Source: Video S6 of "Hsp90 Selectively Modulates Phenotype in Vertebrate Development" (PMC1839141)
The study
The authors partially reduce the activity of the chaperone Hsp90 in zebrafish (Danio rerio) embryos, using the inhibitors radicicol or 17AAG or hsp90 morpholinos, and examine the morphology of wild-type and mutant strains.

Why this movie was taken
Heart morphology was one of the features scored in live embryos. In normal embryos the heart tube bends at about 22–30 hpf into an S-shaped loop, with the ventricle to the right of the atrium. This movie shows a radicicol-treated embryo; it belongs to a set of heart movies of normal and inhibitor-treated embryos. It is a single greyscale transmitted-light view with no fluorescent marker. The heart experiments in wild-type strains used 10 µM radicicol from 30% epiboly, left overnight and then washed out; strain, dose and start of treatment are not stated for this clip. Hearts were generally scored in partially anaesthetised embryos at 48–72 hpf in ventral view; the exact age here is not given. No clock or scale bar; frame interval not stated.

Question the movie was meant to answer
What are the shape and arrangement of the heart in this treated embryo?

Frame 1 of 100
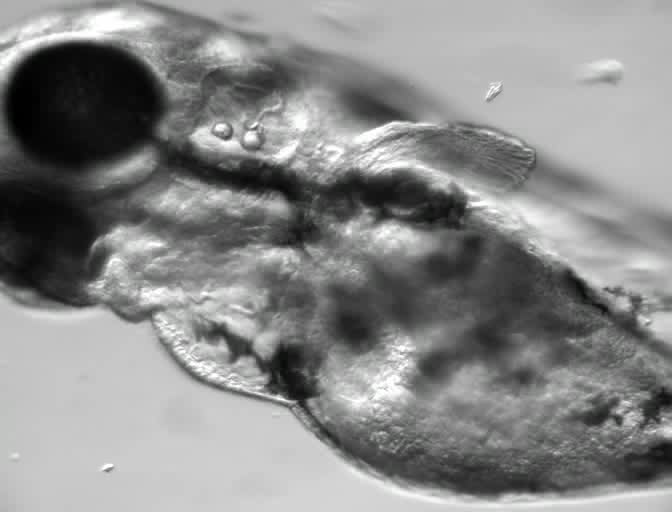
The zebrafish heart is a two-chambered pump lying under the throat, between the jaw and the yolk. Blood returning over the yolk enters the thin-walled atrium, passes into the thicker ventricle and leaves through the outflow tract toward the gill arches. The chambers come to lie side by side because the early tube loops, which needs left–right cues and coordinated changes in heart muscle cell shape. Hsp90 stabilises many signalling proteins, so reducing its activity with radicicol asks whether looping and chamber form still come out reliably.

This embryo is well past the normal looping window: its eyes are densely pigmented, the ear holds two otoliths, and the pectoral fin projects as a flat blade, suggesting roughly three days or so. Body patterning is therefore broadly intact. The heart sits in the small pericardial bulge in front of the yolk, whose thin wall lies close to the tissue inside, so there is no gross fluid swelling of the kind that often accompanies poor cardiac function. Chamber borders are hard to separate from the overlying tissue and pigment cells, and the oblique ventrolateral view weakens any left–right reading. Looping is thus unresolved, and one still frame cannot show beating; wall motion should help identify the chambers.

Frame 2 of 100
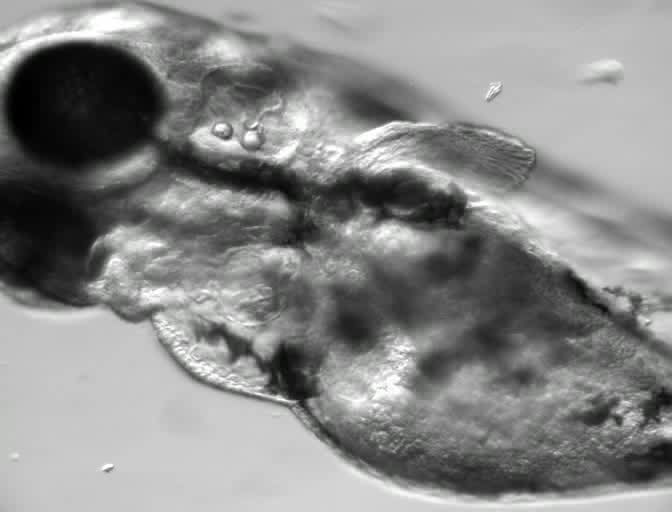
The heart is beating: one chamber has relaxed and begun to fill within one frame, while the eye, otoliths and fin stay still, so this is local muscle movement rather than the embryo drifting. A rounded outline now stands out between the gill region and the yolk. Its dorsal wall has arched outward and its ventral edge has moved outward too, with faint streaks between them. Walls that part as the space between them opens fit filling; a contracting chamber would draw them together.

The chamber's identity is open. It lies near the yolk, where blood enters, but a dark, smooth zone separates the two, so a ventricle with the atrium behind it is at least as likely as an atrium.

The pericardial wall and the pigment cells beside it barely move, perhaps because one chamber fills as the other empties. The moving part lies deeper and more dorsal than the ventral bulge where I first placed the heart. Radicicol has therefore not abolished contraction here; looping remains unresolved.

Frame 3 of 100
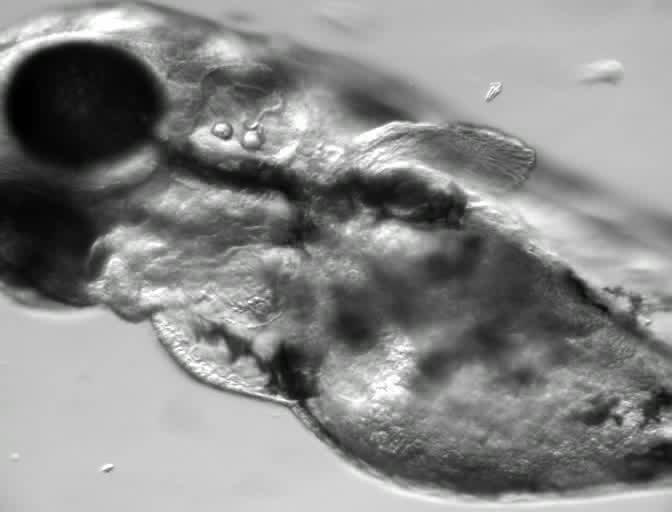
The chamber now appears to be near the end of filling, with blood collecting inside rather than rushing through. Its upper and lower walls have hardly moved since the last frame, but the faint streaks within its lower half have become a cluster of small, distinct grains just inside the lower wall. These are probably red blood cells: smeared while they moved quickly, then resolved individually as they slowed. Wall muscle coming into focus could give a similar texture, so following the grains through a beat should decide.

If they are blood cells, the outline does enclose a blood-filled cavity, which adds to the case for filling. It would also mean that this treated embryo has made red cells and delivers them to the heart. Whether the chamber ejects them effectively is not yet shown. Which chamber this is remains open, and without a second one clearly in view, looping cannot be judged.

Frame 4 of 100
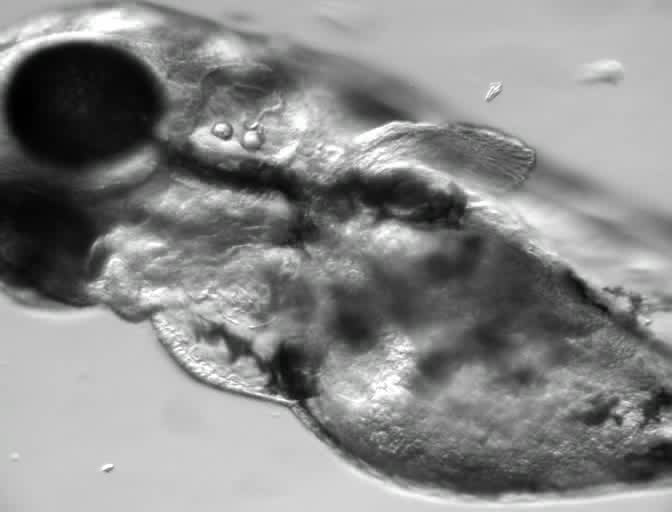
The chamber is at its fullest, and the blood inside it is still moving. The cluster of grains that lay just inside the lower wall has given way to a broader, coarser patch, displaced slightly dorsally and toward the head, with a short curved edge on its yolk side. That edge is probably the chamber's own ventral wall: it lies at least as far out as in the previous frame, and the dorsal wall is still arched.

A contracting chamber would have drawn its walls in, so the patch is better explained as red cells sliding toward the head end of a filled cavity than as muscle folded by shortening. This supports the end-of-filling reading. A final push of blood from the chamber upstream could stir the cells this way, but no atrial contraction is visible, and the first stage of ejection would carry them in the same direction. Neither expulsion nor a second chamber is clear yet, so looping stays open.

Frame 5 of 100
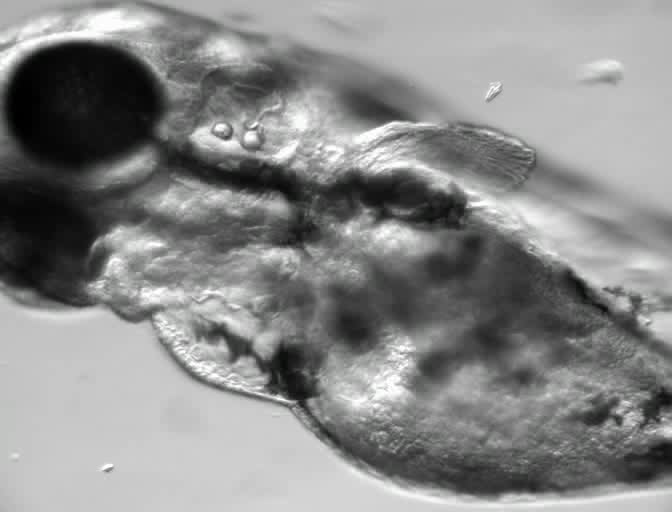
The chamber has contracted and emptied within one frame. The coarse patch has gone, smoother, faintly streaked tissue takes its place, and the curved edge on its yolk side has faded. The dorsal wall has dropped inward and the ventral edge now lies more dorsally, so the space between them has narrowed as its contents left. That fits red cells being driven onward better than muscle relaxing or swinging out of focus, which would not bring both walls together.

On the head side, just dorsal to the ventral pigment cells, a thin crinkled edge has sharpened. It is probably the ventral chamber wall, drawn in and puckered as its contents leave, although pericardial lining tugged by the beat could look similar. If so, the chamber has lost roughly a quarter of its height.

The pigment cells and outer pericardial wall stay put, so the movement remains internal. Where the blood goes is not visible, and the frames do not separate two chambers or resolve looping.

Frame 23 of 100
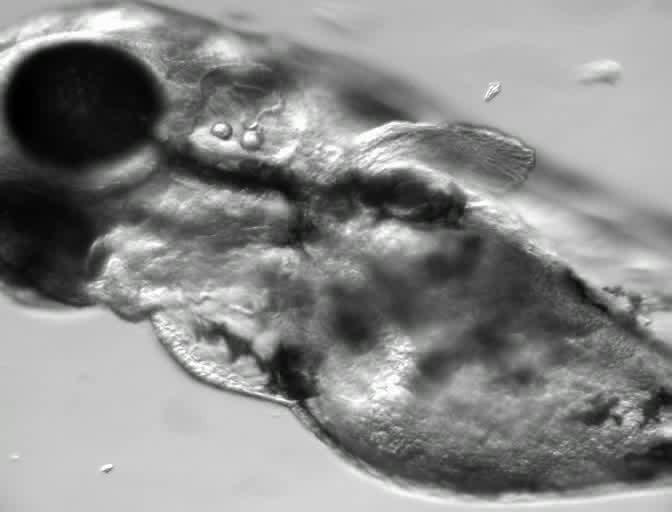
The heart is repeating the same beat in the same place, so radicicol has left this embryo with a steady rhythm over this interval, about six beats since the start. In each cycle, diagonal streaks give way to a compact cluster of grains between the gill region and the yolk. The cluster coarsens, gains a curved edge on its ventral, yolk-facing side, then disappears within one frame, leaving the smooth tissue seen now.

The chamber walls come back to the same positions in every beat, but the grains do not: their pattern carries over from one frame to the next within a filling, and a different pattern appears in the next beat. Muscle folds should recur in place, so the grains are very probably red cells, and each beat brings in a fresh set. The chamber therefore exchanges blood rather than merely squeezing the same cells. Where that blood goes is not visible.

The pericardial wall still lies close and shows no progressive swelling. Only one moving compartment can be distinguished, so rhythm is preserved but looping is still unresolved.

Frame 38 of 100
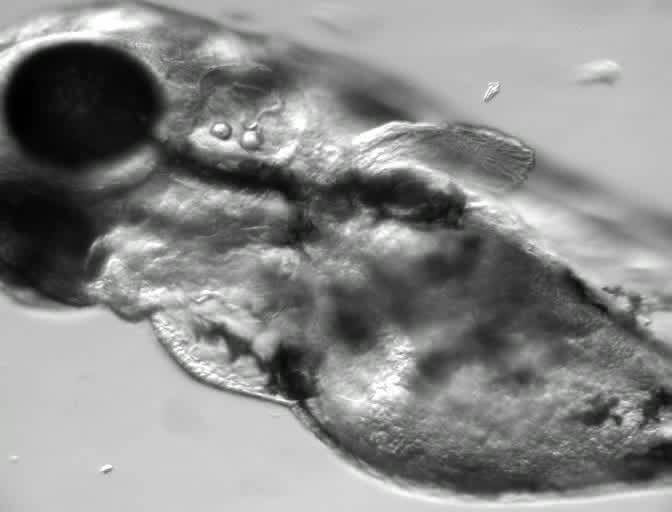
The heart is still cycling through the same phases, and the emptied chamber is just beginning to refill. A thin crinkled edge remains on its head side, but the fold nearer the yolk seen at frame 23 has gone. The grains reappear as streaks, pack into a compact cluster, coarsen and then vanish, so contraction shows no visible weakening and the pericardium no swelling. The beats stay in step with one fixed period of about 3.7 frames, so none was skipped.

A second changing area is now hinted at. The dark, smooth zone between the grains and the yolk is narrower while they are packed, and reaches slightly further toward the head once they have gone. Its yolk-side margin, well away from the grains, also darkens as the chamber empties and lightens as it fills. Two chambers filling alternately would do this: probably a ventricle where the grains gather and an atrium nearer the yolk. Tissue uncovered by the shrinking chamber could explain the near border, but less easily the far margin; changing shadow remains possible. A head-to-yolk arrangement could reflect incomplete looping, but this oblique view also overlaps chambers, so left–right placement remains unresolved.

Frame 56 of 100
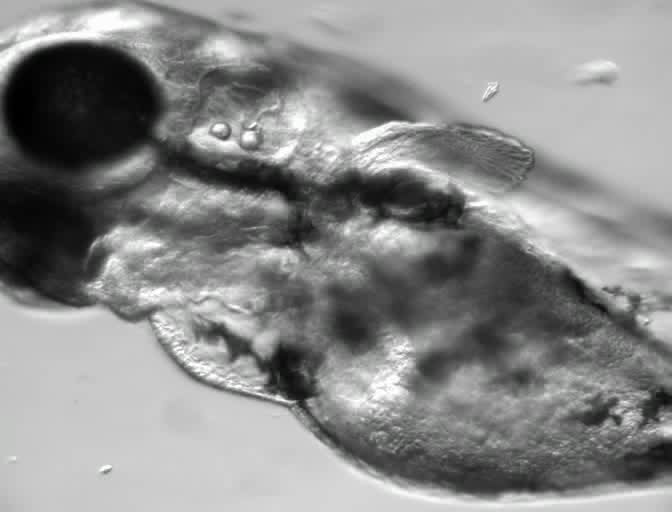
The heart keeps its steady beat, with no sign of failing: grains still streak in, pack together, coarsen and vanish over about four frames, and the pericardial wall still lies close. About five beats after frame 38, the chamber is again largely free of grains, but its thin crinkled edge now runs further toward the yolk, ending in a small bright fold. This catches the emptied wall slightly earlier, before refilling smooths it out, because the beat is not an exact multiple of the frame interval; it does not show arrhythmia.

The filling phase adds to the two-chamber reading. The streaks fan across the border between the dark yolk-side zone and the place where grains then gather, as expected if red cells pass through the atrioventricular opening into a ventricle. As streaks resolve into grains, the pattern shifts headward, away from the yolk. That fits inflow from the yolk side, although fast cells may have moved further than one frame can follow. The atrial border remains unresolved, so looping cannot be scored.

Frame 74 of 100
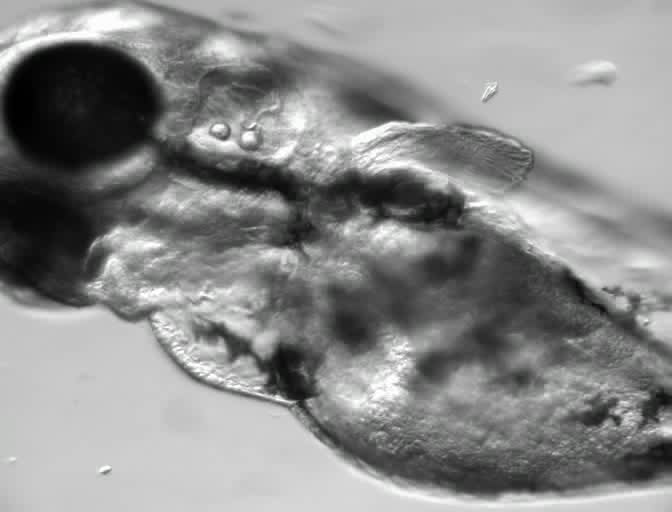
The heart has kept its regular beat, with no lasting change in the chamber or the pericardium. Across the latest beat, the chamber is nearly smooth, fine streaks appear at its yolk-side border, grains pack in and coarsen, and then they vanish within one frame. Because successive beats are caught at slightly different moments, together they trace the cycle more finely. The chamber enlarges quickly at first and then creeps outward over about two-thirds of a beat, whereas its walls draw in during roughly the last sixth. That fits slower filling with red cells followed by quick ejection.

A curved dorsal outline arches over the grains while they are packed and flattens as they go. It behaves as a wall stretched around a blood-filled cavity, probably the ventricle. The fold that reached toward the yolk at frame 56 is absent, leaving a short crinkled edge on the head side, because the chamber is caught just as emptying ends. The fold was a passing phase rather than a change in chamber shape.

Radicicol has thus left a persistent rhythm, but the atrial wall and looping remain unresolved.

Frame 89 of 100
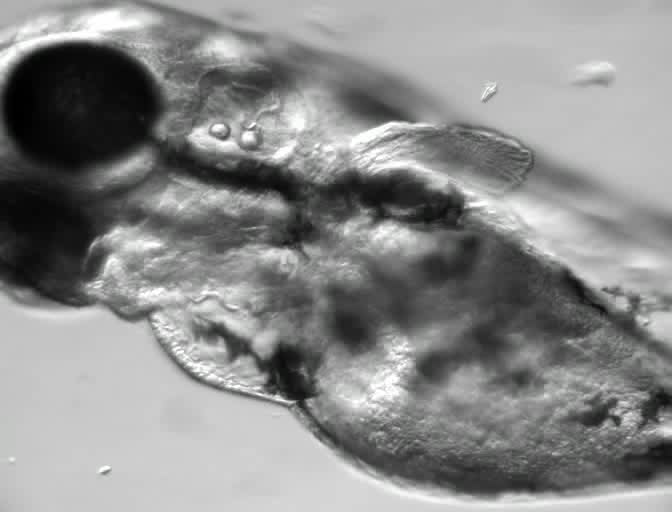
The heart has just emptied its grainy chamber again, and its beat remains steady with no visible weakening or pericardial swelling. The chamber passed from smooth to arced streaks, to a tight cluster of grains, to a coarser cluster with a curved ventral edge, and is now free of grains. The crinkled edge again runs toward the yolk and ends in a fold, as at frame 56, so this is a recurring part of the beat.

The crinkle now lies slightly dorsal to that curved edge, across the place the grains occupied. A ventral ventricular wall drawn inward and puckered as red cells leave would explain this, although pericardial lining tugged by the muscle could too. The dark yolk-side zone reaches headward again, compatible with an atrium filling as the ventricle empties, or with tissue simply uncovered.

Pumping therefore appears sustained after radicicol, but regular contraction does not establish normal looping, and the chambers' left–right arrangement remains unresolved.

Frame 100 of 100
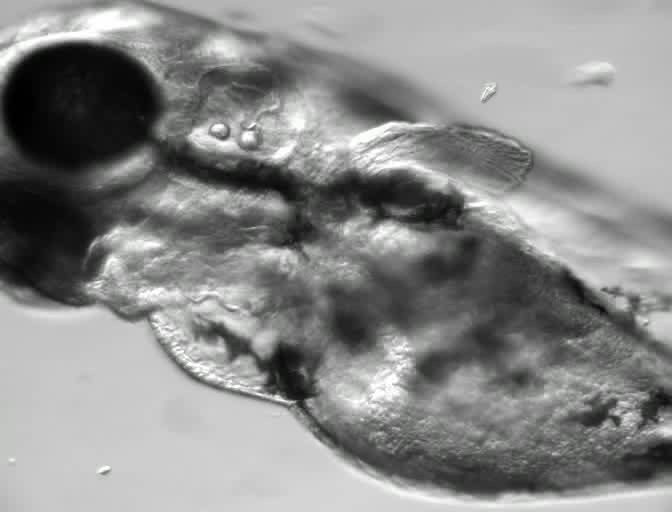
The heart ends the movie as it has run throughout: its grainy chamber has just emptied, with the rhythm kept and no pericardial swelling. In this last beat, arced streaks spread from the dark yolk-side zone, grains pack under the curved dorsal outline, and the cluster coarsens and draws slightly headward before vanishing within one frame. That shift begins while the chamber walls are still stretched, so it fits red cells moving through a full ventricle toward the outflow tract rather than muscle texture carried along by shortening. The crinkled edge returns where the grains were, supporting a puckered wall after emptying.

Radicicol has therefore left this embryo with a heart that contracts regularly and exchanges its red cells at each beat. Two chambers arranged head to yolk remain the likeliest reading, but no atrial wall was ever resolved. In other zebrafish, hearts with defective looping still beat, though more slowly in the mutant described (PMC8354640), so a poorly looped heart could beat like this. A ventral view would be needed to judge whether the ventricle lies to the right of the atrium.

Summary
The zebrafish heart receives venous blood over the yolk into an atrium, passes it to a muscular ventricle and ejects it toward the gill arches. In this radicicol-treated embryo it beat from the first frames to the last. Each cycle took about 3.65 frames, giving 27 beats in 100 frames, with no true rate because the interval is unstated. One fixed period fits every beat, so none was skipped. In each beat, streaks resolved into packed grains as the chamber walls parted. The chamber was fullest as the grains coarsened (frame 4); then both walls drew in and the grains vanished within one frame, leaving a crinkled edge that is probably the puckered ventral wall (frames 5, 56, 89 and 100). The walls returned to the same positions each time, but the grain pattern was new in every beat. The grains are therefore very probably red cells, exchanged at each contraction. Filling took about two-thirds of the beat and ejection about a sixth. The outer pericardial wall hardly moved. The grainy chamber is probably the ventricle, with an atrium toward the yolk. Contraction showed no decline and the pericardium no progressive swelling.

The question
The movie answers the question only partly. It shows one chamber on the head side that fills with red cells and empties (frames 1–5, repeated through frame 100), and no gross pericardial swelling; the companion movie of severe oedema shows a far larger, ballooned sac. A second, yolk-side chamber is suggested by the dark zone reaching slightly headward as the grains disappear (frames 38 and 89), by its far margin darkening at the same moment, and by streaks crossing its border (before frames 56 and 100). Its wall was never resolved. A head-to-yolk arrangement is therefore likely but not proven. The companion movie of a radicicol-treated embryo described as lacking looping has a similar layout: a grainy chamber in front and a second pulsing area behind it. That resemblance is compatible with absent looping here, but it is not a score. The oblique view overlaps the chambers, so normal, reduced and reversed looping cannot be distinguished with confidence. Nor can I attribute any feature to radicicol without a matched control.

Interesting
1. Rhythm and blood exchange persist whatever the state of looping. Pacemaking and contraction may tolerate this Hsp90 reduction better than shaping does, or this heart may have looped normally. I am confident of the rhythm and exchange, but not of that separation. High-speed ventral imaging of treated and control siblings, scoring looping, rate and ejection, would test it.

2. The grainy chamber and the yolk-side zone alternate: the zone's far margin is darkest when the chamber is empty and lightest late in filling, as expected of an atrium loading with blood while the ventricle ejects. Confidence is moderate, because shadow from the moving chamber could contribute. Labelled red cells and heart muscle in fast optical sections would show flow direction, backflow and any delay between chambers.

3. The grains drift headward and dorsally while the chamber is still full, before the walls draw in. Blood may already be sliding toward the outflow tract, or a last atrial push may be stirring it. The drift is clear when beats are pooled; its cause is not. Tracking single red cells through the outflow valve at high speed would distinguish these.

